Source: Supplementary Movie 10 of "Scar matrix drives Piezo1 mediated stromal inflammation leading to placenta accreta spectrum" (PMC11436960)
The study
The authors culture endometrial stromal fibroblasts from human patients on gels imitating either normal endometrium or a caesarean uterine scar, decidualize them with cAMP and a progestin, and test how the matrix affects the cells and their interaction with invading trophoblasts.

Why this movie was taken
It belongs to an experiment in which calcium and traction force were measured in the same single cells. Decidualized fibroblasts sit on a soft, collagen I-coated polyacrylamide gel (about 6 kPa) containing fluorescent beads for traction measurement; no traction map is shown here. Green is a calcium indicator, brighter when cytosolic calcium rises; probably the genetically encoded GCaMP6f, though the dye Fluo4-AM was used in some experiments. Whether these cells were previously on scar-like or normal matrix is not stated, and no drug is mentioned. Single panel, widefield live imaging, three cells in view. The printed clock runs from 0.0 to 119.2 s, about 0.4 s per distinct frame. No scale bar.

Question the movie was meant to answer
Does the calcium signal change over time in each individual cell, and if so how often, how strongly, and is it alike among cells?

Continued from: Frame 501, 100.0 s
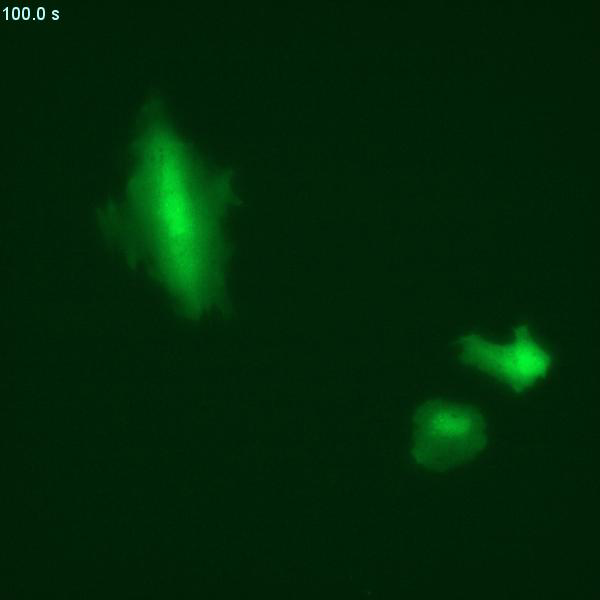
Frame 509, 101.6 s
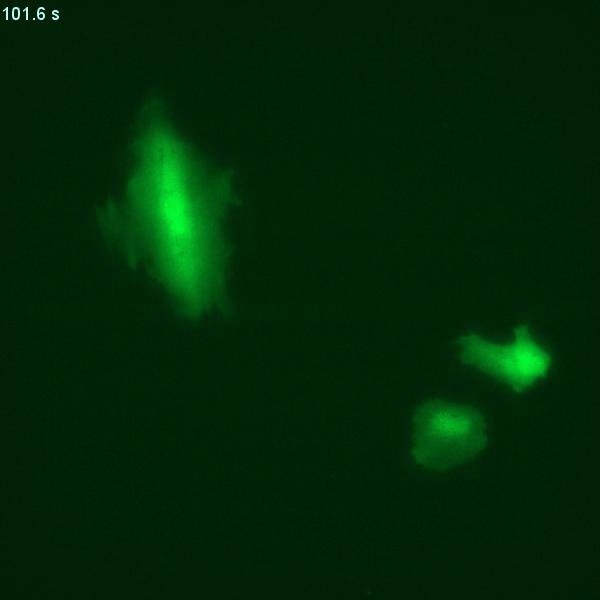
The spindle-shaped fibroblast is still adding calcium to its cytosol, and supply has not yet fallen back to match the pumps. Its signal gains about 10% in these 1.6 s, with the mid-body approaching the display's maximum. The ends now gain as fast as the mid-body, while the side lamella that led the climb has slowed to about 3%, the same handover as in the first rise. The compact neighbour gains about 2% more and stands about 8 to 9% above its level at 93.2 s.

This climb has a longer faint foot than could be recorded for the first, but once under way it is no slower: it crosses each level about 76 to 78 s after the first climb did. Its timing is therefore so far consistent with a repeatable build-up, as expected if ER refilling, IP3 or channel entry recovers at a similar pace each time. Two rises show only recurrence, not a regular rhythm.

Because the mid-body may soon be clipped, the dimmer cytoplasm is the better guide to the coming peak. The margins hold, so there is still no visible shortening.

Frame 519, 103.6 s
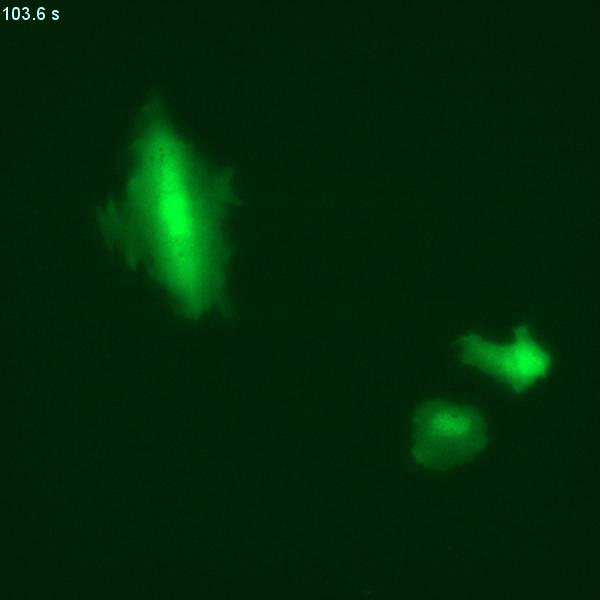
The spindle-shaped fibroblast has still not reached the peak of its second transient, because calcium supply remains ahead of the pumps. Its mid-body is already near the display's maximum, so the dimmer cytoplasm is the useful guide. That cytoplasm brightens by about 10 to 15% in these 2 s, most at the two ends and in the lamella away from the neighbours. The side lamella that rose first adds only about 5%. Late filling of the ends fits calcium, or the signal admitting it, spreading from an early side over several seconds, without a sharp front. The compact neighbour adds about 2%, so both cells are still gaining together; the rounded one holds.

The small dark spots near the upper end stand out more, and a few beside the main row are now visible. Vesicles or lipid droplets that exclude the indicator would gain contrast this way as the cytosol around them brightens, so they need not be newly formed; slight refocusing could add to it. They and the margins hold their positions, so the rising calcium is still not producing visible shortening.

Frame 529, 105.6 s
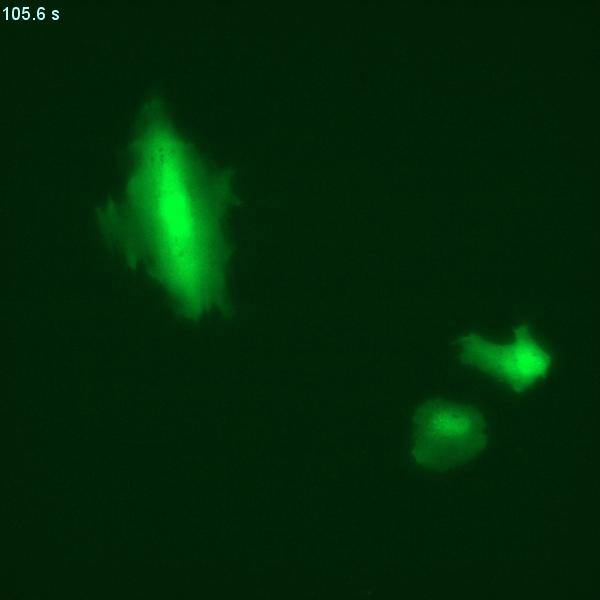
The spindle-shaped fibroblast is still gaining cytosolic calcium, so supply exceeds removal and the second transient has not turned over. Its signal rises by about 8% over these 2 s, more slowly than before, in the cytoplasm above and below the nuclear region and most at the ends. The compact neighbour gains about 1%. The saturated mid-body zone lengthens along the cell axis. This could be mistaken for a calcium wave leaving the nucleus, but more probably the thick cytoplasm next to it is reaching the display's limit as calcium rises throughout the cell.

The first peak came at about 32 s, so the two peaks will be at least some 74 s apart. The steepest part of this climb was about 40% faster than that of the first, and the unclipped cytoplasm already matches the first peak. The second event is therefore at least as strong, which suggests that stores, entry or IP3 had recovered fully in between. The margins still hold without visible shortening.

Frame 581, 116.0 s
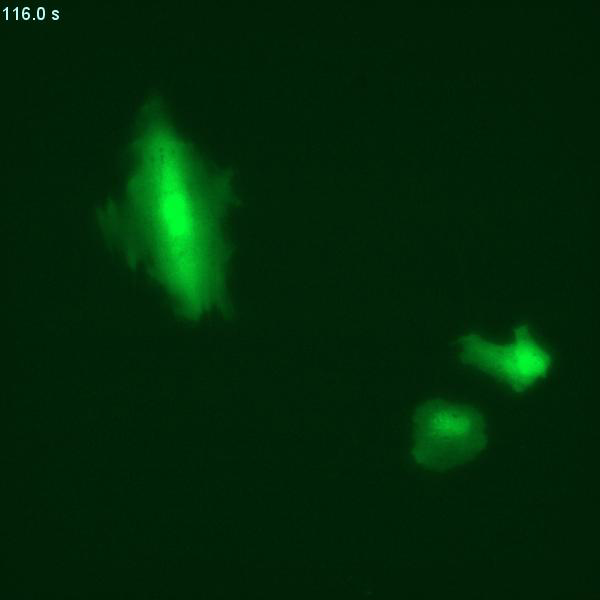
The spindle-shaped fibroblast has passed the peak of its second calcium transient, so its pumps have again overtaken entry and release. Its signal is highest at about 109 s, then fades through the cytoplasm above and below the nuclear region and in the lamellae, ending below its level at 105.6 s. The lower end turns over last, at about 110 s.

The compact neighbour crests at about 110 s too, some 16% above its low near 78 s, and then eases back by about 4%, more in its process than in its body. The two cells thus turned over together this time, although their earlier crests were about 27 s apart. One coincidence cannot establish coupling, but the spindle cell can no longer be called the only active one. The rounded cell keeps creeping up instead.

The spindle cell's peaks are about 77 s apart, its first real interval, though one interval cannot establish a regular rhythm. Rat myofibroblasts on soft substrates have calcium periods of similar length, most often about 84 s at 5 kPa [PMC3653915]. The second crest is slightly higher than the first in unclipped cytoplasm.

The clipped zone shrinks back to a compact oval as the cytoplasm beside it dims, supporting saturation of thick cytoplasm rather than a nuclear wave. The margins neither retracted at the peak nor spread afterward, so any change in tension remains invisible without the bead data.

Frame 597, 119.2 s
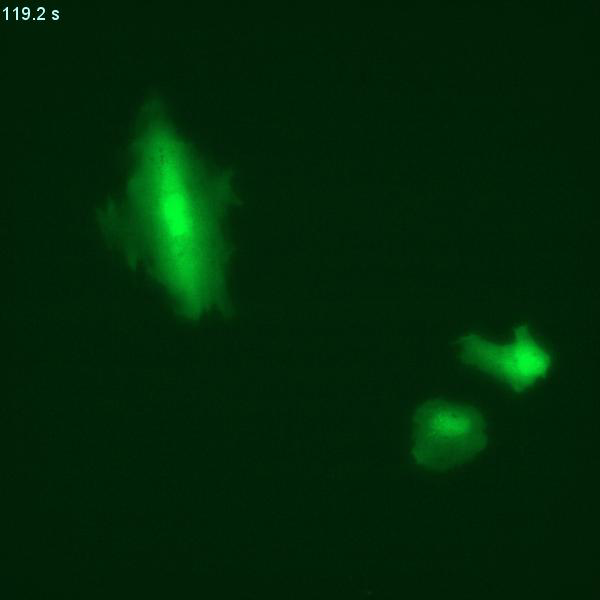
The spindle-shaped fibroblast is still clearing calcium from its cytosol as the recording ends, so its second recovery is cut off before baseline. Its signal fades by about 7% over these 3 s through the cytoplasm on both sides of the nuclear region and in the lamellae, without a rebound or front. The nuclear oval stays near the display's limit. It was equally bright at 103.0 s, when the cytoplasm stood at this same level on the way up, so nothing here shows calcium lingering in the nucleus.

In two minutes this cell made two slow transients about 77 s apart, each roughly doubling its signal above the gel background and each beginning in the same side lamella. The compact neighbour made two much weaker rises, about 16 to 17% each, cresting near 58 and 110 s, and is now slowly declining. The rounded cell drifted up by about 14% overall, with a small crest near 55 s; refocusing could account for part of that. Activity therefore differs among cells mainly in strength. The shared crest near 110 s leaves weak coupling or a common late trigger possible, while the separate first crests argue that each cell can rise on its own.

No margin moved visibly with either large rise, so whether these transients drive traction, or follow it, depends on the bead data.

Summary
These decidualized fibroblasts keep cytosolic calcium low with pumps. Supply from the ER, plasma-membrane channels or both can raise it and, through calmodulin, potentially increase myosin pull. The large spindle-shaped cell was already edging upward when recording began, climbed clearly from about 10 s, peaked at about 32 s and fell to a trough at about 66 s. It began to creep up again at about 68 s, steepened after about 93 s, peaked at about 109 s and was still recovering at 119.2 s. Both transients were slow and rounded. They were not quite uniform: in both, the side lamella facing the neighbours reached half its rise about 4 to 5 s before the cell's long ends, although no sharp front was visible, and the first fall was nearly simultaneous everywhere. Supply probably swelled from a preferred side while pumps throughout the cell followed. The frames cannot separate store release from entry. The compact neighbour made two much weaker rises, cresting near 58 and 110 s, and the rounded one changed less still. No margin visibly retracted, so the adhesions held whatever extra tension arose. Traction is not shown, so the link from calcium to force remains untested here.

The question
The movie answers it partly. Calcium clearly changes in the spindle-shaped cell, which made two transients with peaks about 77 s apart; one interval gives no reliable frequency, though it lies in the range known for myofibroblasts on soft substrates [PMC3653915]. In its unclipped regions the signal above the gel background reached about 2.1 and then 2.3 times the trough, so the second rise was slightly larger; unknown resting calcium and mid-body clipping still prevent a true calcium amplitude. The cells are not alike. The compact cell's rises were about 16 to 17%, its first crest came some 27 s after the spindle cell's and its second almost with it. The rounded cell rose by about 14% overall, with a small crest near 55 s, and slight refocusing could explain part of this. The separate first crests argue against one trigger controlling all cells throughout, but weak coupling late in the recording cannot be excluded. Three cells and one short recording cannot settle either rhythm or coupling.

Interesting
1. Both large rises begin in the same side lamella, with the mid-body sides next and the ends last. A fixed cluster of channels, adhesions or responsive ER could start them; a thin lamella with much membrane for its volume could also simply fill first. The thin lamella on the other side does not lead in the same way, which favours a local feature. Confidence: high for the order, low for the cause. Test: fast confocal imaging, with local removal of external calcium or block of stretch-sensitive channels at that edge.

2. The compact cell's second weak rise coincides with the spindle cell's. The differing time courses of its process and body argue against a lamp change alone, and the dark gel beside it shows no matching rise. ATP, gel strain or chance could explain the match. Confidence: moderate that it is real, low that the cells are coupled. Test: record 20 to 30 minutes with a calcium-insensitive reference, with and without an ATP-degrading enzyme, and measure bead displacement between the cells.

3. The nuclear region gains proportionally more than the cytoplasm above and below it, but shows no consistent lag: at matched cytoplasmic levels it is about as bright during the fall as during the rise. In another recording of this study, nuclei likewise become brighter than cytoplasm after the PIEZO1 opener Yoda1, so the indicator probably enters the nucleus. Confidence: moderate. Test: unclipped confocal imaging with nuclear and cytosolic indicators.

